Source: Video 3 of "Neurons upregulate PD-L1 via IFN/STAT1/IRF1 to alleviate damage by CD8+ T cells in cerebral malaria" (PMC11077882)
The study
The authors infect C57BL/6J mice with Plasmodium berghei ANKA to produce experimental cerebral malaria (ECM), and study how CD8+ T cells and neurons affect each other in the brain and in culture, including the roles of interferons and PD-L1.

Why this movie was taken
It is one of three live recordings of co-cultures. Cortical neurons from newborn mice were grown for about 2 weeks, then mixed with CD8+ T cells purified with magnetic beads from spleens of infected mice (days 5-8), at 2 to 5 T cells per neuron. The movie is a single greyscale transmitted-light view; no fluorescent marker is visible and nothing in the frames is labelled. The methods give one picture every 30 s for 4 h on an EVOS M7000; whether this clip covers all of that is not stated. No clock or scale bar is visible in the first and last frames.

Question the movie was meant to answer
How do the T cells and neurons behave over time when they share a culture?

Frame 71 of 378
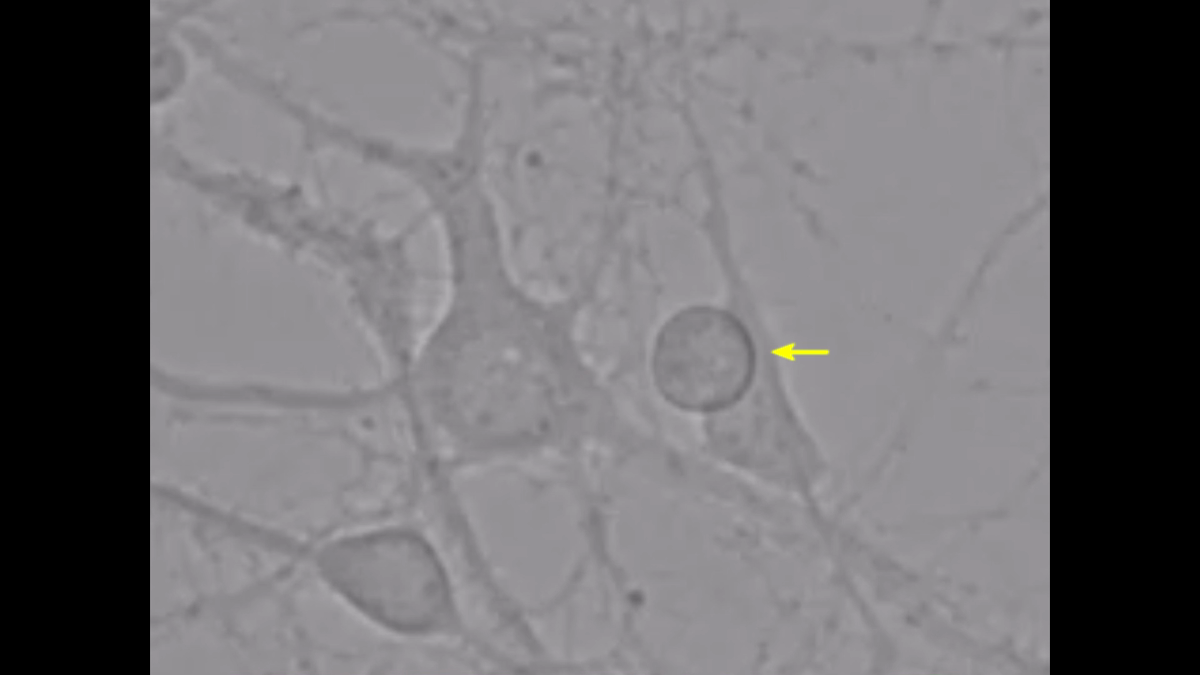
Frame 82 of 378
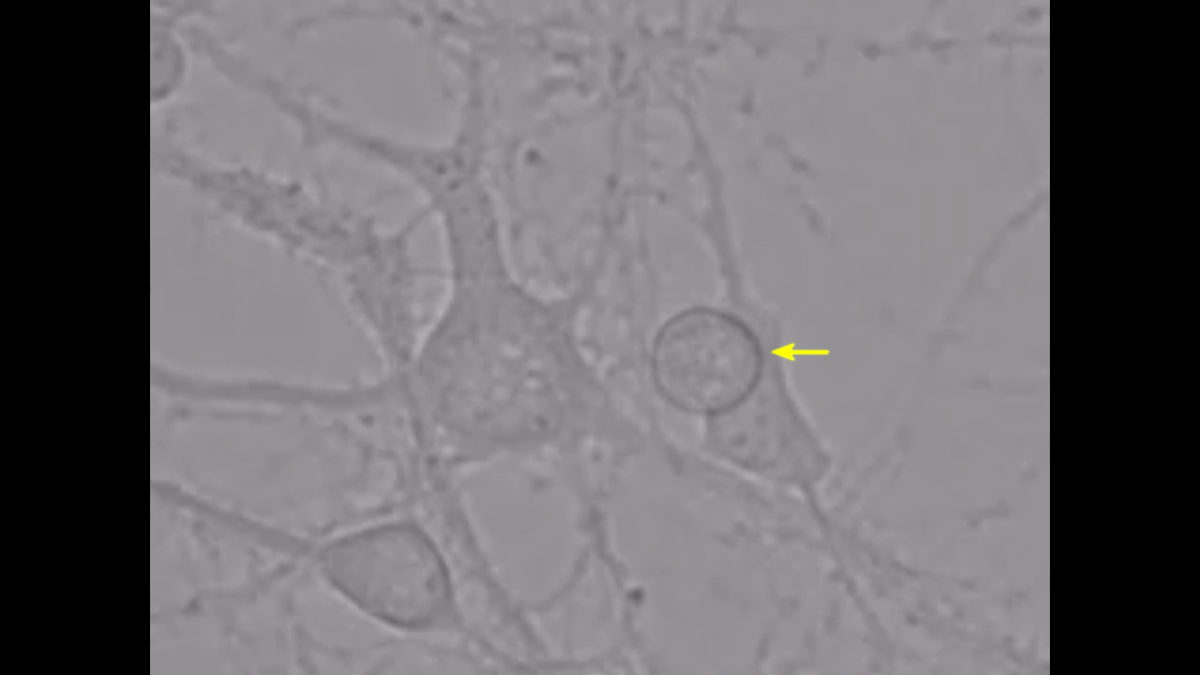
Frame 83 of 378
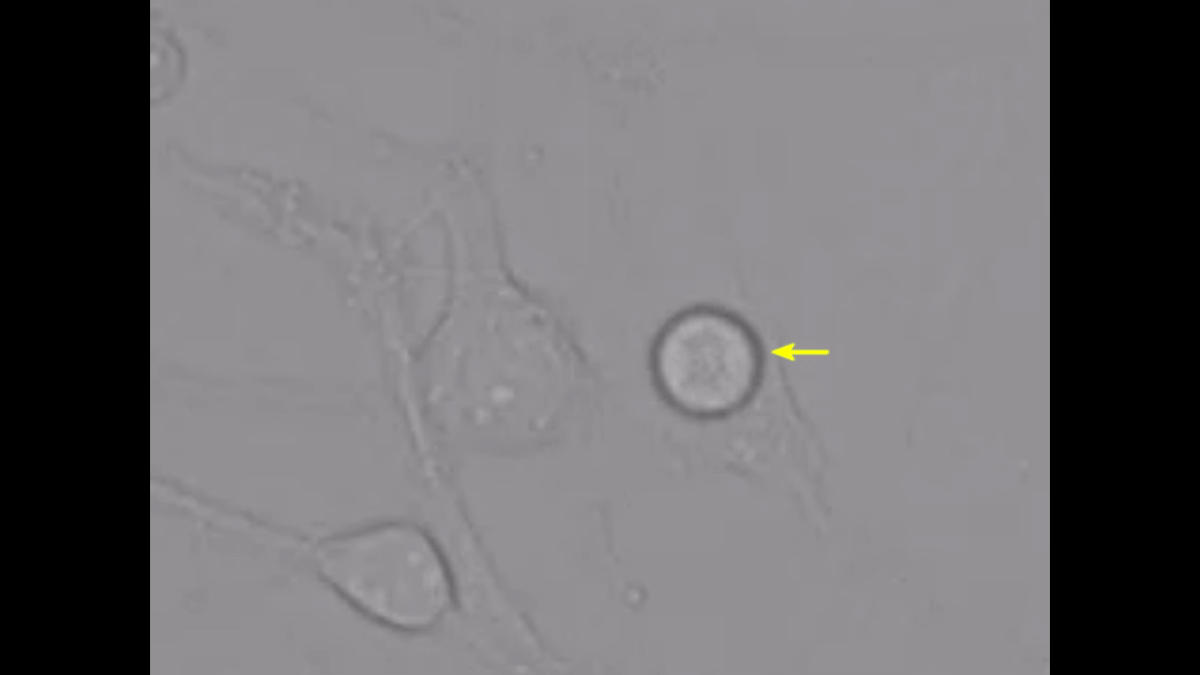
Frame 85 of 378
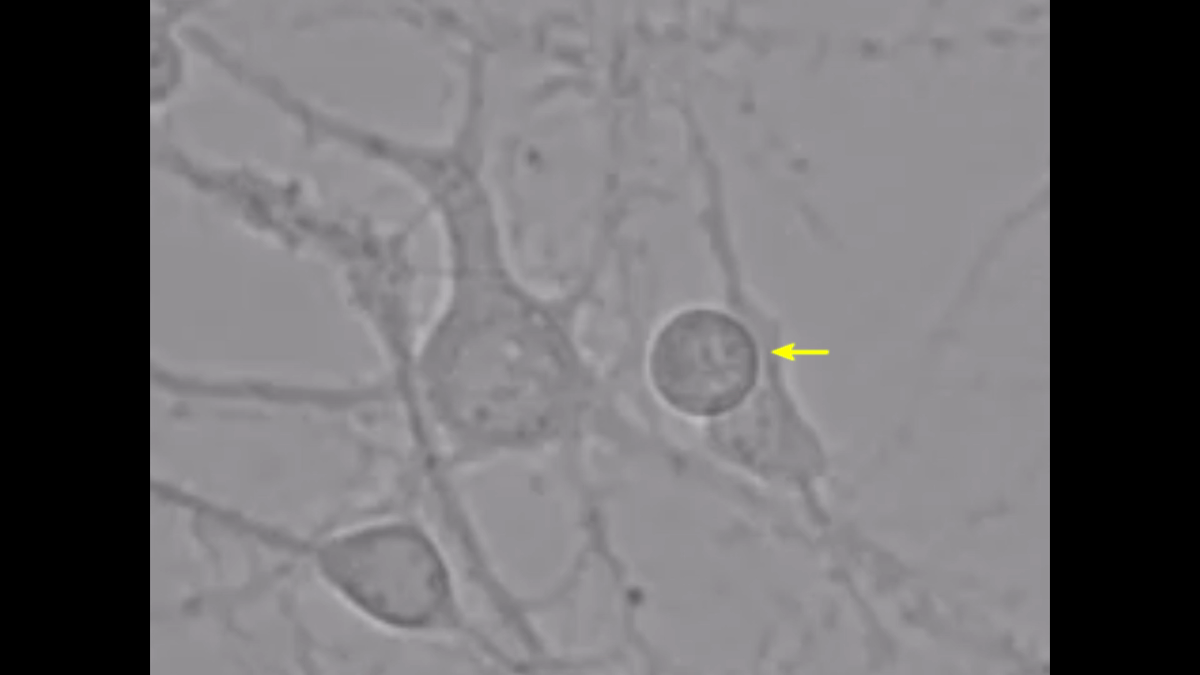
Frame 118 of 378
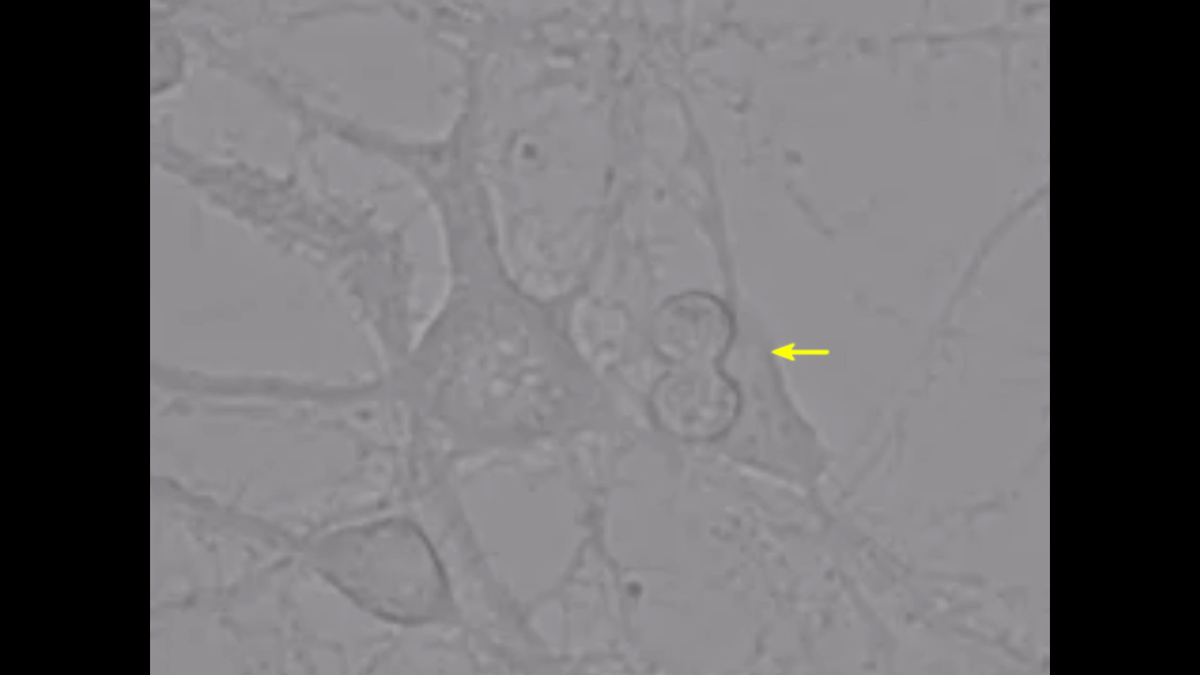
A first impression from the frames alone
A probable CD8+ T cell divides while resting on a neuron. Seen: the sphere becomes oval by frame 97, is furrowed by 108, and is two cells by 130. Each daughter is about four-fifths of the parent diameter, as expected for a volume-conserving split. Inference: this is a dividing lymphoblast, so cells from infected spleen can complete division in contact with, or just above, a neuron. The background mentions only mutual effects and does not mention proliferation. Splenic priming alone could have committed the cell, and a glial progenitor is not strictly excluded.

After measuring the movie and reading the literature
T cell divides over a neuron, already reported
One round cell lying over a mouse neuron really does split into two near-equal daughters, but this is what the paper made the movie to show, and a single unlabelled cell with no neuron-free control cannot tell us whether the neuron caused the division.

What cannot be tested comes first: no marker identifies the cell, no movie lacks neurons, and nothing blocks antigen presentation, so the cause of the division is untested.

The division itself is real, in 1 of 1 arrow-marked cells in 1 of 3 movies. A smooth sphere about 100 px across elongates at frames 97-99, notches at 101-103, furrows by 108 and is two bodies by 124-130. The daughters are near equal and 0.72-0.81 of the parent's diameter, around the 0.794 expected if volume is halved; focus shifts prevent a stricter volume test. A rough waist measure falls overall but not steadily. There is no cut or abrupt focus change from 86 to 130, and both daughters persist to the last frame. Overlap, fragmentation and splicing do not fit.

The first reader's interpretation is partly supported. A CD8+ T cell is likely, from the cells added and the authors' arrow and legend. Contact is inferred, because one transmitted-light plane shows overlap only. The reader was right that splenic priming could be enough: activated lymphocytes cycle within hours, and human CTL divide on coated slides without neurons.

The clip says little about triggering. Frames 1-2 show a smaller cell beside debris, then a cut to a sphere of about its final pre-division size; the gap is unknown and identity is unproven. If each picture is held for 2.5 frames, none was dropped and the interval is 30 s, only about 18 min separate the cut from elongation. Most growth therefore came before continuous filming (inference). I do not claim that mitosis had already begun: other round cells in Videos 1 and 2 stay round without dividing, the daughters also stay round, and chromosomes are not resolved. Neuron contact in the unfilmed gap remains possible.

The two other co-cultures show no clear division by eye (0 of 2). That argues against division being common after contact, but neither is a control.

The finding is not new. The source paper cites this movie for ECM CD8+ T cells proliferating after interacting with neurons within a few hours and infers reactivation by neurons. Figs 1D and 6G show Ki67+ CD8+ cells in brainstem. Figs 1, 2 and 6 give no co-culture division count. The same group also reports proliferating CD8+ cells in ECM brainstem and with microglia. What is left is a caution: one uncontrolled division cannot establish reactivation by neurons.

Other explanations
1. Neuron contact re-stimulated the cell to divide (the paper's inference): about 15%, untested. For: overlap with a neuron; neuronal MHC-I rises after co-culture; the unfilmed gap could hold the trigger. Against: 1 cell; 0 of 2 other neuron co-cultures show a clear division; no neuron-free control; full size at the cut.
2. Dividing glial or other progenitor: about 4%. For: no label; glia not excluded. Against: free, smooth round cell and daughters; authors' labelling.
3. Overlapping cells separating, a splice or focus artefact, or apoptotic fragmentation: about 1% together. Against: continuous furrowing without a cut from 86 to 130, near-equal smooth daughters intact to frame 378.

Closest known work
Nearest: PMC11077882 (source; passages and Figs 1, 2, 6 and graphical abstract opened) reports this same event in this same movie. Left as new: nothing biological; only our size and time measures and the caution about the cut.
PMC10916431 (passages opened): same group; Ki-67+ CD8+ T cells in ECM brainstem, proposed re-activation with astrocytes as cross-presenting cells. Differs: in vivo, static, astrocytes.
PMC12129709 (passages opened): higher Ki67+ share of ECM CD8+ T cells after co-culture with activated microglia. Differs: microglia; no filmed division in passages read.
PMC9960285 (passages opened): live imaging of effector CD8+ T cells on cortical neurons; no division described in passages read.
PMC8100528 (passages opened): human CD8+ T cells on neurons and astrocytes; motility, not division.
PMC7867409 (passages opened): human CTL filmed dividing on coated slides, so neurons are not required.
PMC2975678 (passages opened): CD8+ T cell cycle times.

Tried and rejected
Splice or focus artefact: rejected for 86-130. Roundness at frame 3 as proof that mitosis had begun: dropped, because other round cells do not divide and daughters stay round. Metaphase plate: changing bands at 93-100 are not resolvable as chromosomes. Growth before division: 96-98 px at frames 14-55 and 99-101 at 85-95 is within focus effects. Exact volume conservation: not shown; ratio ranges 0.72-0.81. Daughter death, as in the Discussion: not seen by frame 378, where both are intact and one has a pale extension or body beside it; the clip may be too short. Repeat in other movies: 0 of 2.

